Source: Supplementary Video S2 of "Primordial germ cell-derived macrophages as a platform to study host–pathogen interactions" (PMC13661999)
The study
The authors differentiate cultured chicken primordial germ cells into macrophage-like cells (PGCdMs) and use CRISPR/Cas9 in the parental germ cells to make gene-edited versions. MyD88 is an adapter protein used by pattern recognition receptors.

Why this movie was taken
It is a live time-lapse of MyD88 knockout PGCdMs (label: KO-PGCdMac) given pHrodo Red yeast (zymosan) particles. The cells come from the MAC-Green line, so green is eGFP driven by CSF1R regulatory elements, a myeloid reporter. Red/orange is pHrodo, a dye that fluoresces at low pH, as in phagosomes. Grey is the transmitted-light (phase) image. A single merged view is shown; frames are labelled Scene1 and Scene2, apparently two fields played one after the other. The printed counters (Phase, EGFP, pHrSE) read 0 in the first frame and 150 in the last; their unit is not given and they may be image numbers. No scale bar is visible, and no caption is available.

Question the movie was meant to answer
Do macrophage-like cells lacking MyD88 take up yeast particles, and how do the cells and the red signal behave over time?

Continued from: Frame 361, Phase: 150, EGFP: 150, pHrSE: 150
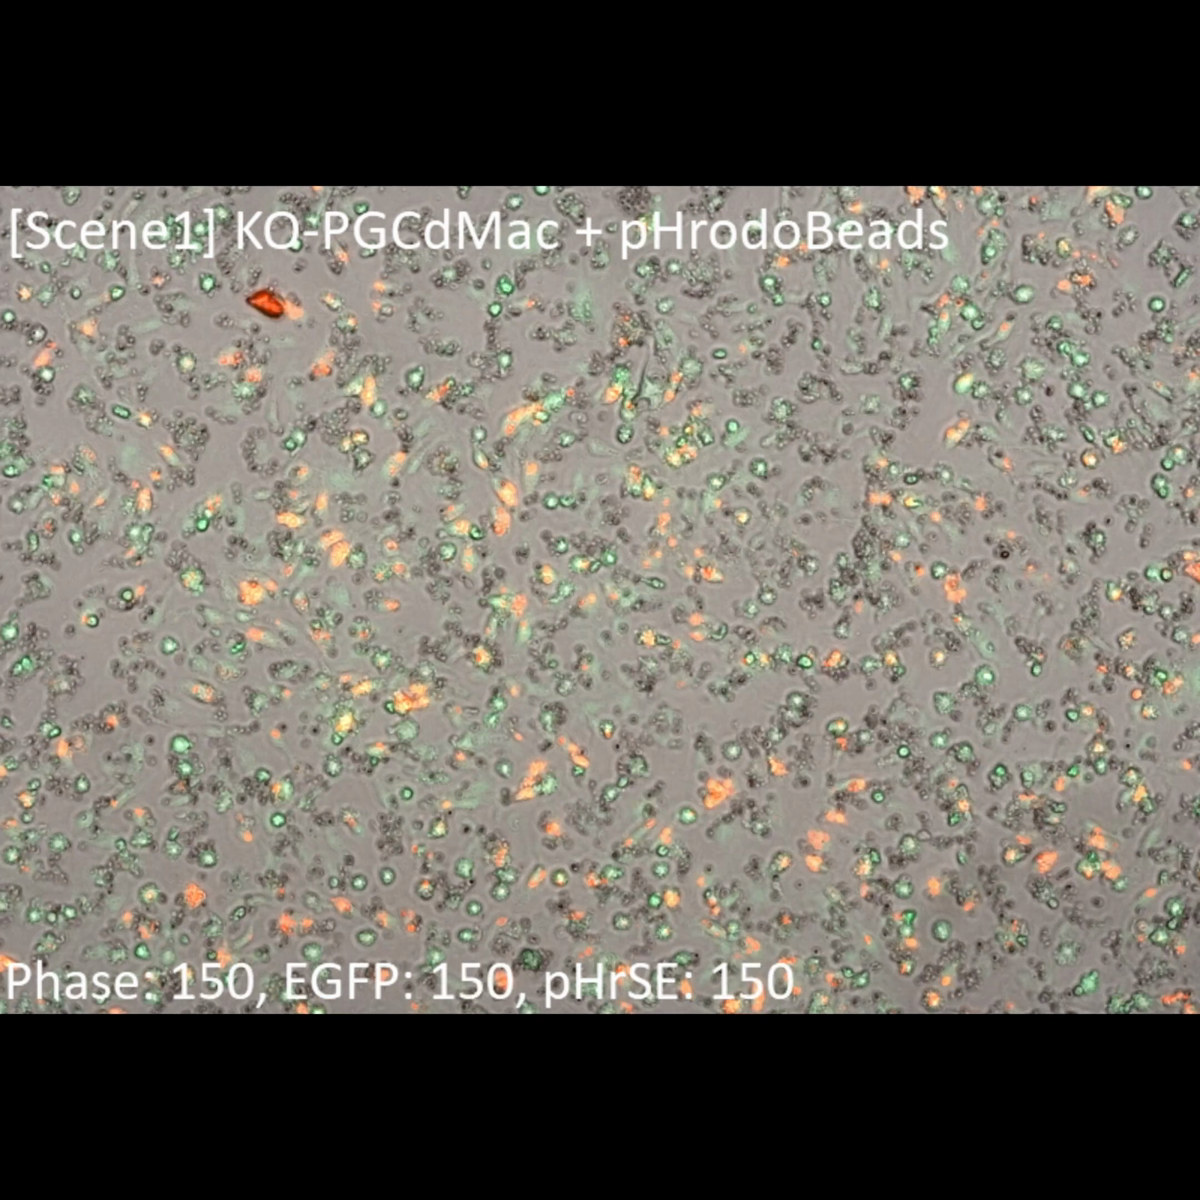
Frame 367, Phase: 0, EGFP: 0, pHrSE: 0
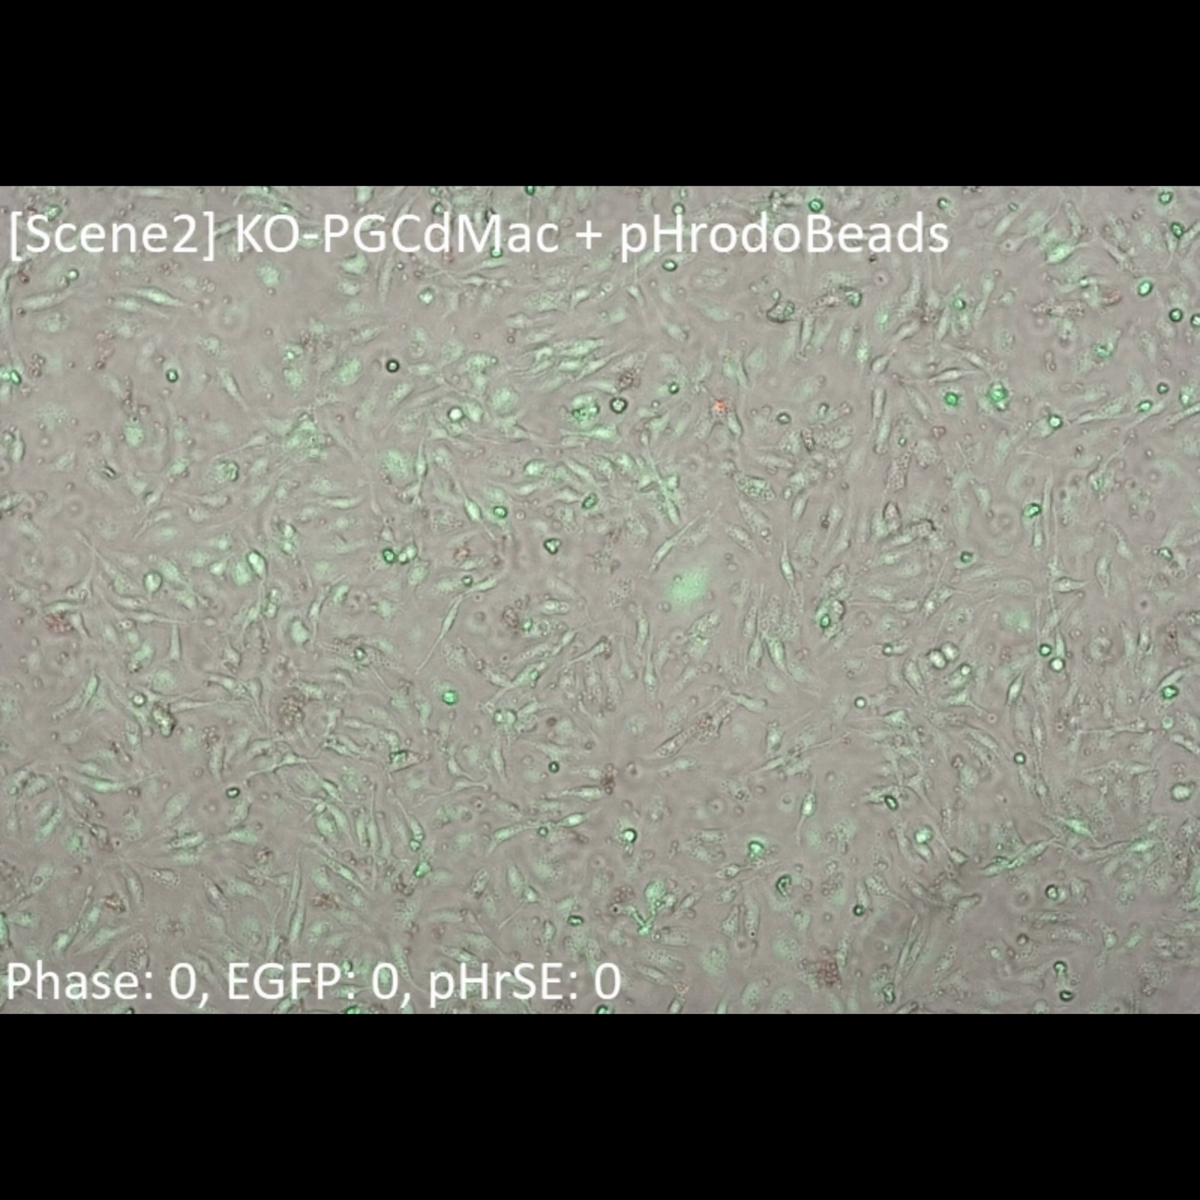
The MyD88-knockout cells have not lost their cargo. The movie has restarted in a second field, where the cells are at baseline and almost no acidified cargo has built up. This field offers an independent check on the uptake seen in the first.

Most cells here are spread or spindle-shaped and many carry fine processes, as expected of adherent macrophage-like cells. CSF1R-driven eGFP is widespread across these flat cells, so its fading in spread cells of the first field probably came later, through flattening, bleaching or focus, rather than from poor myeloid differentiation. Some cells look granular, perhaps with vesicles or vacuoles, before any strong pHrodo signal.

Faint pHrodo marks only a few granular clumps among the cells. Their grains are similar in size to single zymosan spheres, so these are probably the first particles to settle, glowing weakly near neutral pH, or very early uptake; autofluorescent debris is also possible. The abundant free zymosan spheres are still mostly missing, as at the first field's start, because they have yet to sink from the medium.

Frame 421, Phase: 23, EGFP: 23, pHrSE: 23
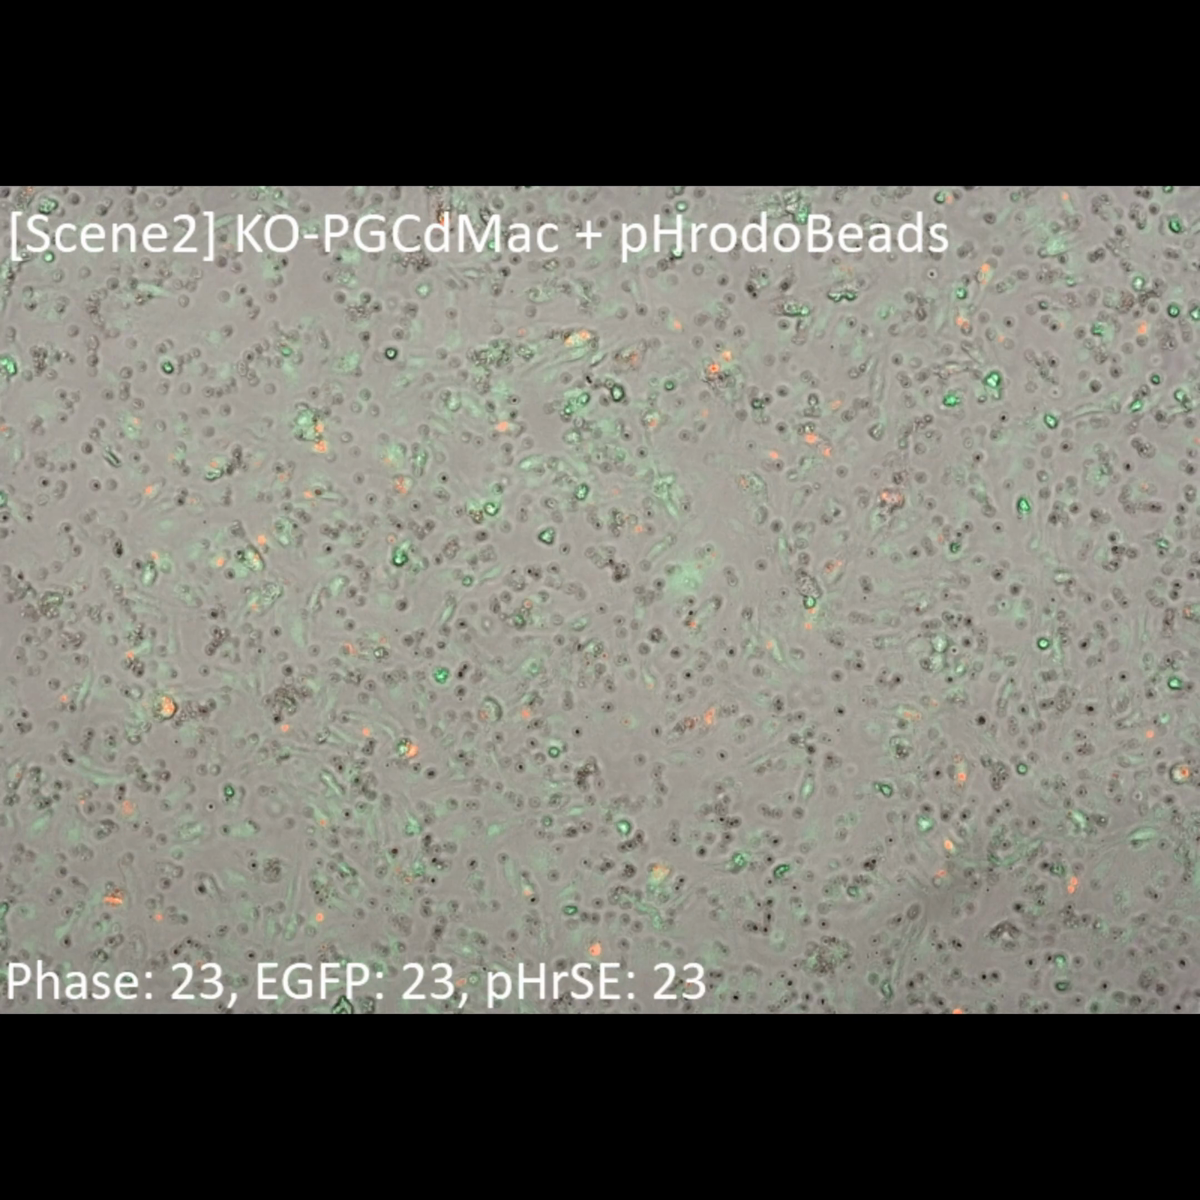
The MyD88-knockout cells in this second field also begin engulfing and acidifying cargo, and on nearly the same schedule as the first, so the early response is reproducible rather than a local quirk. The first new pHrodo sites appear beside eGFP-positive cells by about count 8, and about 60 are present by 23. Early sites persist and brighten, as expected when sealed phagosomes acidify and more are added.

One faint clump present at the start brightens strongly while others stay weak, so that one was probably cargo being taken up; the others may be bound but not yet engulfed, or not accessible. Zymosan spheres again settle over cells and gaps alike from about count 3 to 8, but most stay dark. Landing near a cell is therefore not enough: a particle must be sealed in and acidified to report.

The eGFP of flat cells fades together with their phase outlines as the spheres sharpen, while rounded cells stay bright. A focus shift therefore explains the fading better than bleaching or reporter loss, although flattening may contribute.

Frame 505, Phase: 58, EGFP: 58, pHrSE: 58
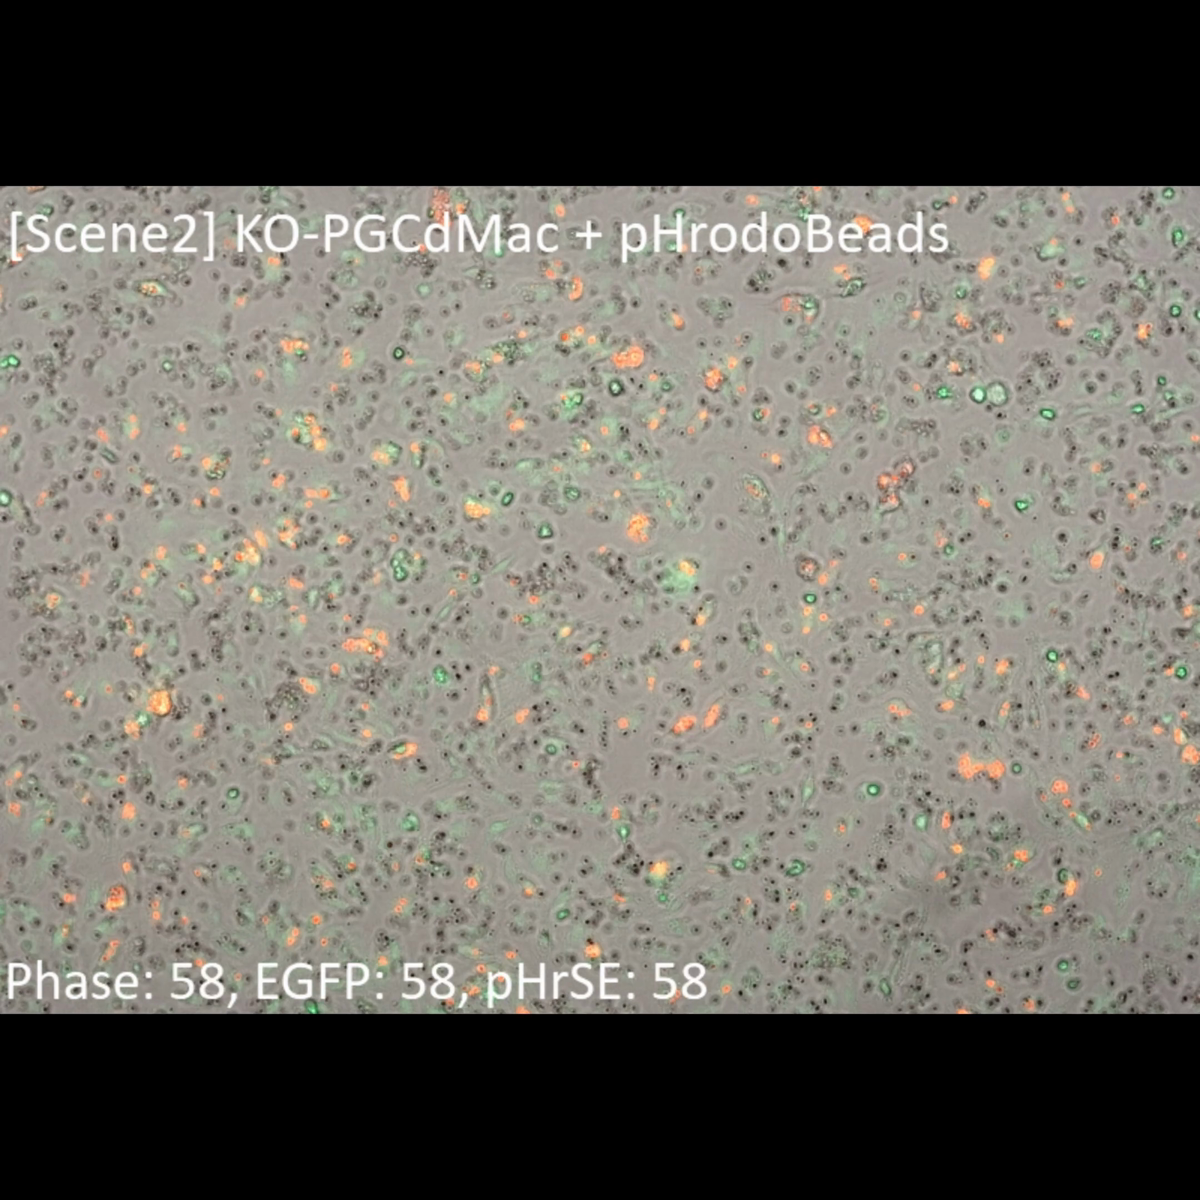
The MyD88-knockout cells enter their main loading phase, repeating the sustained uptake of the first field over the same counts. They do so in two ways: cells already holding cargo add more, and many new cells become pHrodo-positive, so sites rise from about 60 to over 200. In one elongated patch, a few faint grains at count 28 become a bright, granular mass by about 45, as expected when successive phagosomes acidify within one cell or a tight group. Another granular cell lights up only around count 40 to 45, so start times are staggered, probably by chance particle contact.

Several eGFP-positive cells gain pHrodo, which ties uptake to reporter-bearing cells, while many compact eGFP-bright cells stay empty and may be poorly spread or less phagocytic. One of these slides off a large, pale neighbour between about counts 40 and 50, showing that two overlapping cells can pass for one swollen cell. Most zymosan spheres remain pHrodo-negative, but a few bodies of the same size now carry ring-like signal, as expected when single particles with dye on their surface sit in acid phagosomes.

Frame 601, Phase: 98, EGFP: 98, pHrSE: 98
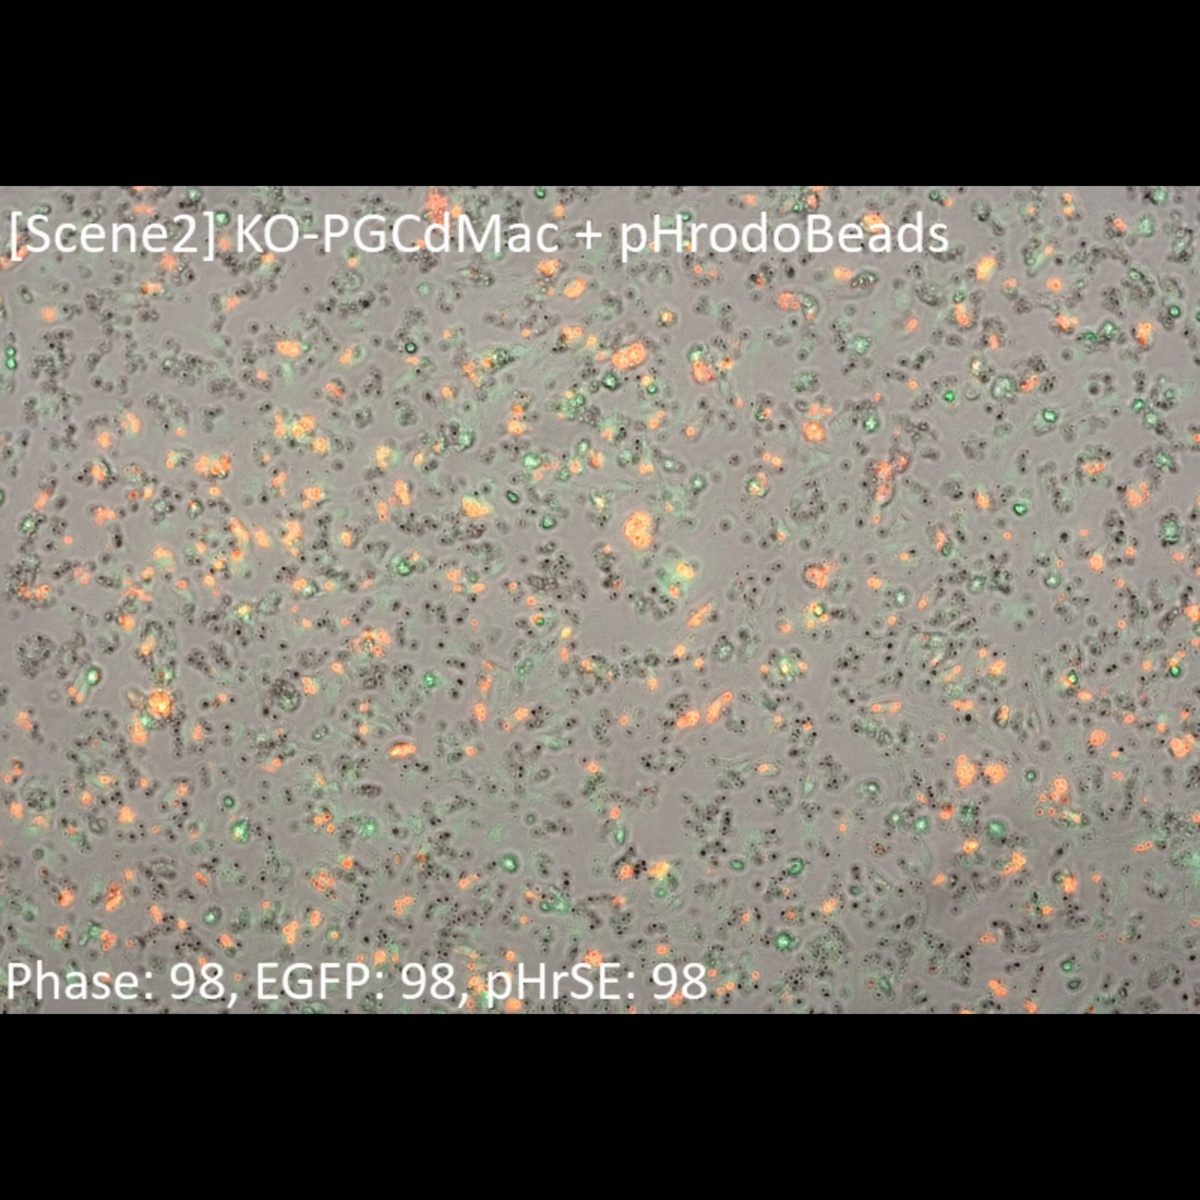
The MyD88-knockout cells are still taking up and acidifying cargo, but recruitment is slowing as nearly all established pHrodo sites persist, much as in the first field. New sites appear at about a third of the earlier rate, so the continuing rise comes mainly from cells that already hold cargo. The clearest gain is in one granular, eGFP-bearing cell with a few pHrodo grains at count 58. It becomes a broad bright mass by about 78, as expected when more phagosomes acidify within one reporter-bearing cell.

Cargo-laden cells keep remodelling: the multi-lobed group draws out lengthwise, and a dumbbell-shaped pair separates. The elongated patch that filled earlier holds its signal until about 92, then its middle dims by 98 while most of its grains stay lit, so about a quarter of the lit area is missing. Movement of the cell in depth or rearrangement of its phagosomes could do this without cargo loss.

Rounded eGFP-bright cells again become more common, here from about count 90. The compact bright cell that slid off its pale neighbour loses its eGFP between about counts 65 and 88 and leaves a pale outline. Leakage of cytoplasm through a failing membrane is likely, but no bursting is seen. One granular eGFP-positive cell sits among many zymosan spheres yet stays pHrodo-negative, so contact alone does not produce an acid signal.

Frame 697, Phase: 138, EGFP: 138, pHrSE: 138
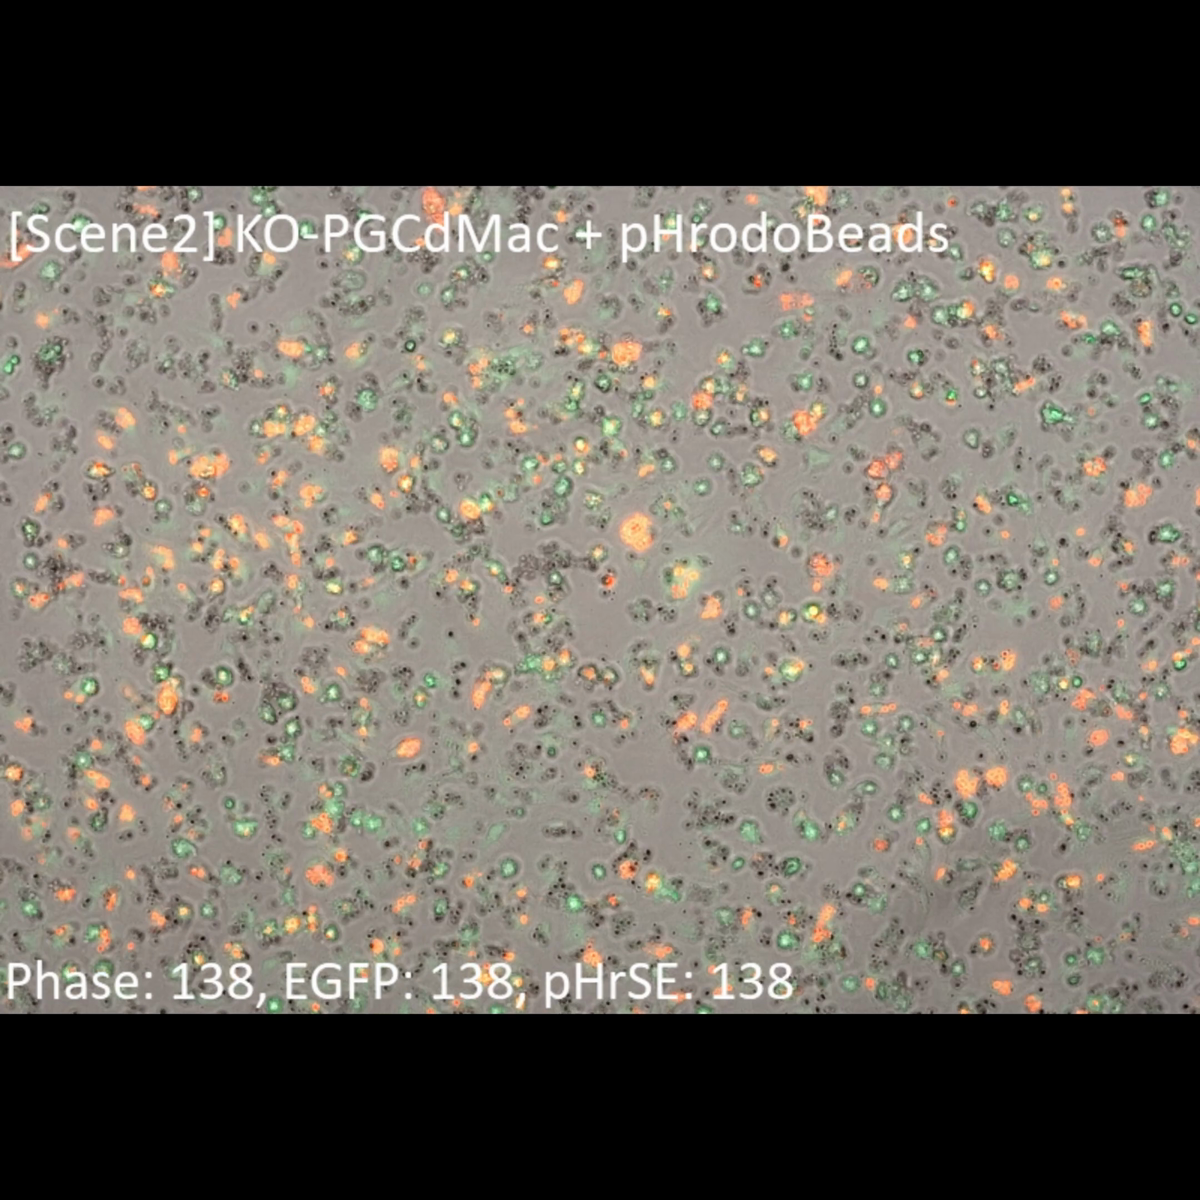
The MyD88-knockout cells approach the same late state as in the first field: most established pHrodo sites persist, few new ones appear, and the cells keep changing shape. The elongated patch that dimmed at 98 regains most of its signal by about 103 and keeps it, so it had not simply shed its cargo. A granular eGFP-bearing cell beside the large central loaded mass is still filling: its few pHrodo grains spread through much of its body from about count 118 as its eGFP looks weaker, so it is probably still acidifying phagosomes, though pHrodo may mask the reporter. The central mass itself becomes rounder and keeps its signal.

Rounded eGFP-bright cells multiply, some with a small pHrodo-positive centre. One nearly flat cell becomes compact and bright within about ten counts, and others follow at different times, so the cells are rounding individually rather than all shifting focus. In the companion movie, knockout cells given LPS without particles also round up and brighten, so zymosan cargo is not needed for this shape change; stress, imaging or MyD88-independent signalling could cause it.

Zymosan spheres draw together into a large clump, leaving barer ground. An eGFP-bright cell lies within the clump by about 118, so it probably hauls in particles stuck to its surface as it rounds. The clump stays largely pHrodo-negative. One nearby spot, already faint at 98, becomes intense by about 118 and lies at the edge of the clump as it spreads, so gathering does not ensure acidification.

